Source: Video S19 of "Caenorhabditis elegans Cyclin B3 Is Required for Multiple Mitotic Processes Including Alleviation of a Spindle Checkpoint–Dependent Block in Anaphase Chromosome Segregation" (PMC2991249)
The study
The authors deplete proteins by feeding worms double-stranded RNA (RNAi), then film fertilised oocytes and one-cell embryos to test what CYB-3 does in cell division, including its relation to the spindle assembly checkpoint and the motor dynein.

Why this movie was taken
It is a comparison condition. The one-cell embryo comes from an OD110 hermaphrodite treated with smc-4(RNAi), which removes a condensin subunit needed for mitotic chromosome condensation; CYB-3 is not targeted. Green is GFP::MDF-2, the worm version of the spindle checkpoint protein Mad2. Red is mCherry::histone H2B, which marks chromosomes. Both channels are overlaid in a single panel; Video S18 is the matching GFP-only version. Spinning disk confocal, 60x lens, Z-sections 1 µm apart; the methods give 30 s between images for live imaging. There are 19 frames, with no clock or scale bar visible in the first and last frames. The embryo's long axis is roughly vertical; which end is anterior is not labelled.

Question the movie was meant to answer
Where is MDF-2 relative to the chromosomes, and does this change over time, when a condensin subunit is depleted?

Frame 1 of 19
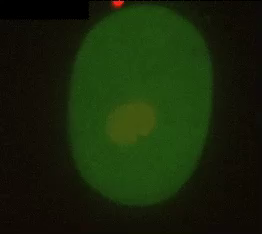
The one-cell *C. elegans* embryo is preparing for its first mitosis, with both parental genomes still packed as diffuse chromatin. The H2B signal fills a two-lobed, notched body with no resolvable chromosome threads, most likely the oocyte and sperm pronuclei pressed together. They lie slightly off-centre, away from a bright H2B spot at the embryo's edge. That spot is probably a polar body, which would make its end anterior and fit pronuclear meeting in the posterior half.

Normally the pronuclei condense their chromatin, centre, and break down their envelopes, and spindle microtubules then capture the chromosomes. Worm chromosomes are holocentric, with kinetochores built along their length. MDF-2/Mad2 can be recruited to kinetochores lacking proper attachment, where it helps produce the inhibitor that restrains APC/C and delays anaphase. Condensin, which contains SMC-4, compacts and stiffens chromosomes; its loss in other work impairs condensation and causes anaphase bridges. The experiment asks whether such defective chromosomes, with CYB-3 untouched, gather and keep MDF-2.

MDF-2 is mostly cytoplasmic but is already mildly concentrated in the joined pronuclei, about one-fifth above the cytoplasm. It is diffuse there, with no foci that would mark kinetochores. The smooth chromatin probably reflects SMC-4 loss rather than only an early stage, because the study's control embryo shows chromosome threads at a similar level of nuclear MDF-2.

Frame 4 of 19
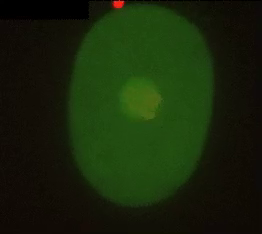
The joined pronuclei have centred, and the embryo now appears to be entering prometaphase, with MDF-2 building up further in the nuclear region. The pronuclear complex moves toward the polar-body end, mostly in the first frame interval and then slowly, until it sits near mid-embryo. This fits posterior meeting followed by centration, which in other work depends on dynein pulling on microtubules from the centrosomes.

MDF-2 climbs at each step, from about 1.2 to 1.5 times the cytoplasmic level. At first it fills the same outline as the H2B, so it probably accumulates inside the pronuclei while their envelopes still exclude cytoplasm. In the last interval the total H2B signal of the nuclear region drops by about a third and the remaining chromatin draws toward one side with a ragged edge. Soluble histone escaping through permeable envelopes would explain this, although a focal change could add to it. MDF-2 does not escape with it: it holds a rounded zone that now extends beyond the H2B, so it is not confined to kinetochores and is probably being retained in the nascent spindle area. The chromatin still shows no separate compact chromosomes, as expected if SMC-4 is low. Enrichment alone does not show an active checkpoint.

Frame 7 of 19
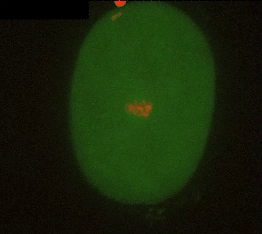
The chromosomes are gathering into a ragged metaphase-like plate while MDF-2 disperses from around them. H2B first narrows into a band across the embryo's long axis, with MDF-2 still filling the zone on both pole-facing sides, as expected if microtubules are congressing chromosomes within a nascent spindle. The plate then tightens but stays lumpy, without resolved chromosomes, consistent with weak condensation after SMC-4 loss. It also shifts away from the polar-body end, possibly the start of the posterior spindle displacement known in this cell.

The MDF-2 zone fades over two frames to a faint haze near the plate. H2B sharpens meanwhile, so blur alone is unlikely, though a focal change could contribute. No bright MDF-2 line persists on the chromosomes, so they show no strong, lasting kinetochore recruitment; whether the checkpoint was satisfied or barely engaged remains open. Sister sets have not visibly separated.

A second H2B body inside that end, probably the second polar body, strengthens its identification as anterior.

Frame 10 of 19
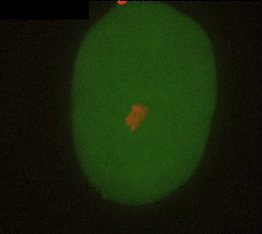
The chromosomes have lost their metaphase-like arrangement, and the embryo may be attempting anaphase without cleanly parting its sister chromatids. The H2B mass first thickens along the embryo's long axis, with frayed threads projecting toward the poles, then draws together and ends as an oblique, elongated clump. Spindle pulling on weakly compacted, entangled chromatin would explain this, matching the bridges seen after condensin loss in other work. However, the clump's final size is close to that of the earlier plate, so a tilted spindle could instead have turned an unseparated plate. Changing focus adds uncertainty, and no two distinct daughter sets are visible.

The mass shifts further toward the presumed posterior, then stalls, which supports the posterior spindle displacement suggested earlier.

MDF-2's faint haze near the plate has dissolved into an even cytoplasmic level. The misshapen chromosomes therefore show no visible renewed MDF-2 recruitment, giving no sign of a sustained checkpoint response, although weak kinetochore binding could go undetected.

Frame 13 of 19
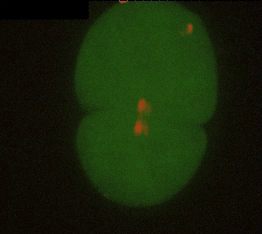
The embryo is in anaphase and has begun cytokinesis, but its sister chromatin sets remain joined by a bridge. Two dense H2B masses first part along the long axis, then move only slightly farther apart over the next two frames, while the strand between them thins without breaking. This favours the attempted-anaphase reading of the last clump over a merely tilted plate. Spindle forces are probably pulling poleward on sisters that stay entangled, since condensin normally helps resolve and stiffen them.

The cortex nonetheless starts to furrow, first on one side and then on both, probably in response to spindle signals. The furrow lies between the masses and leaves a larger presumptive anterior cell, as posterior spindle displacement predicts. Its deepening slows by the current frame, and the bridge still crosses its path.

MDF-2 stays evenly cytoplasmic, with no visible enrichment on the masses or bridge. The segregation defect therefore neither visibly re-recruits MDF-2 nor prevents mitotic exit from beginning.

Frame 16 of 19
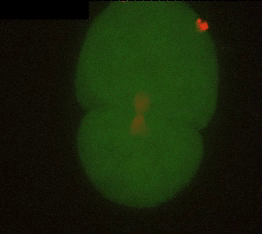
The embryo is probably entering telophase with its two chromatin sets still joined, so nuclei are starting to re-form without having separated. Each H2B mass swells to almost twice its earlier area, dims and loses its dense core, with the anterior one rounding up, while the distance between their centres barely changes. Decondensation and early nuclear assembly would spread the same histone through a larger volume. A focal shift, suggested by the sharpening polar body, may add to the dimming, but the steady swelling over successive frames favours real decondensation.

The two masses now meet at a narrow neck, giving an hourglass. Poleward pulling has evidently failed to resolve the entangled sisters, and spindle force is probably waning. The furrow's outer notches hardly deepen, yet a thin MDF-2-poor seam runs inward from each, probably where ingressing membrane excludes cytoplasm. The notches therefore do not show how far the ring has closed. Nor do they show that the bridge is blocking it, because the study's control embryo, which has no bridge, has even shallower notches.

MDF-2 remains evenly cytoplasmic, with no visible enrichment on the bridge or in the presumed nuclei. Mitotic exit thus continues despite unfinished segregation.

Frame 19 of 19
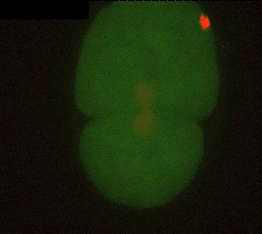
The embryo continues to exit mitosis and partition its cytoplasm, although its two re-forming nuclei remain tethered. Both H2B masses keep swelling and fading, each growing by about two-thirds in area while their combined H2B signal stays roughly constant, which strongly supports chromatin decondensation and nuclear growth over simple loss of focus. Their centres also move about a quarter farther apart, to roughly one-seventh of the embryo's length, so some separating force or nuclear displacement persists.

The neck between them dims almost to a gap one frame before the end, then is plainly visible again as a short bridge nearly as bright as the nuclei. A slight change of focus probably explains the dip, so the link has not visibly been cut. Entangled DNA probably still joins the sisters, although this resolution cannot show whether it is one continuous fibre.

The oblique furrow becomes nearly transverse, and the MDF-2-poor seams on both sides reach somewhat farther inward, toward the neck. Whether the ring closes around the bridge, cuts it or later regresses is not shown.

MDF-2 remains evenly cytoplasmic. In this embryo, it therefore concentrated around the chromosomes only transiently, from before envelope breakdown until early anaphase, and did not visibly return during failed segregation. Strong, lasting recruitment is thus absent here, but weak checkpoint signalling cannot be excluded.

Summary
Times assume every 30 s image was kept. The spindle aligns and parts sister chromosomes while Mad2-type checkpoint signalling can delay anaphase; condensin normally makes the sisters resolvable. At 0 min (frame 1), the joined pronuclei hold diffuse chromatin and already contain MDF-2 about one-fifth above the cytoplasm. By 1.5 min (frame 4) they have centred and MDF-2 peaks at about 1.5 times the cytoplasm, in a zone that outlasts the probable breakdown of the envelopes. By 3 min (frame 7), the chromosomes form a lumpy, metaphase-like plate and MDF-2 has faded to a haze, which persists until 4 min (frame 9). By 4.5 min (frame 10), the H2B mass is an oblique clump, best explained in hindsight by early, failing anaphase. From 5 to 6 min (frames 11–13), two masses part but remain bridged, and a furrow forms. From 7.5 to 9 min (frames 16–19), the masses swell and dim as nuclei probably re-form, still joined by a narrow neck, while the furrow's inner seams advance. Thus weakly condensed chromosomes congress but do not separate cleanly, while mitotic exit proceeds.

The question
MDF-2 changes location over time. It is mildly enriched in the pronuclei at first (frame 1), strongest in a rounded zone around and beyond the chromosomes (frames 4–5), reduced to a haze near the plate (frames 7–9), and evenly cytoplasmic from frame 10 onward. MDF-2 is at most slightly brighter on the chromosomes than beside them within this zone, and I see no return on the anaphase bridge (frames 11–19).

The study's companion movies give the comparison. The control embryo (Videos S14 and S15) shows much the same cycle: MDF-2 fills the pronuclei, peaks at about 1.45 times the cytoplasm, and fades through metaphase and anaphase. The cyb-3(RNAi) embryo (Videos S16 and S17) instead keeps MDF-2 on its chromosomes at about twice the cytoplasm or more, even while its cortex furrows. Condensin loss and the resulting bridge therefore do not reproduce the lasting recruitment seen without CYB-3. Other work likewise describes Mad1 and Mad2 staying diffusely around mitotic chromosomes after envelope breakdown in early worm embryos [PMC13104992]. One embryo per condition is shown, weak kinetochore binding could be missed, and localisation alone does not measure checkpoint activity.

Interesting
1. Chromatin separation stalls: four minutes after the masses part (frame 19), their centres are about one-seventh of an embryo length apart, against nearly one-third in the control. Entangled DNA may be resisting spindle pulling, or the spindle may elongate poorly. Short separation is clear; the cause is moderately likely to be the bridge. Tracking centrosomes, then cutting the bridge or spindle with a laser, would distinguish them.

2. The furrow advances toward a surviving bridge, and turns from oblique to nearly transverse between frames 16 and 19. This does not show that the embryo ignores trapped chromatin, because the known Aurora B response delays final abscission, and bridges made by depleting condensin I were eventually resolved in other worm embryos [PMC5820297]. The movie ends before that stage. I am confident about the reorientation, unsure about its cause and the furrow's fate. Longer three-dimensional imaging of membrane, tubulin and AIR-2 (Aurora B) would test this.

3. MDF-2's early zone fills the pronuclei before breakdown and then extends beyond H2B (frames 4–6), as it also does in the control. It may be loaded by nuclear import and then retained in a spindle-associated region rather than mainly bound to kinetochores. Confidence is moderate. Co-imaging a kinetochore marker, the nuclear envelope and tubulin, with and without nocodazole, would test this.

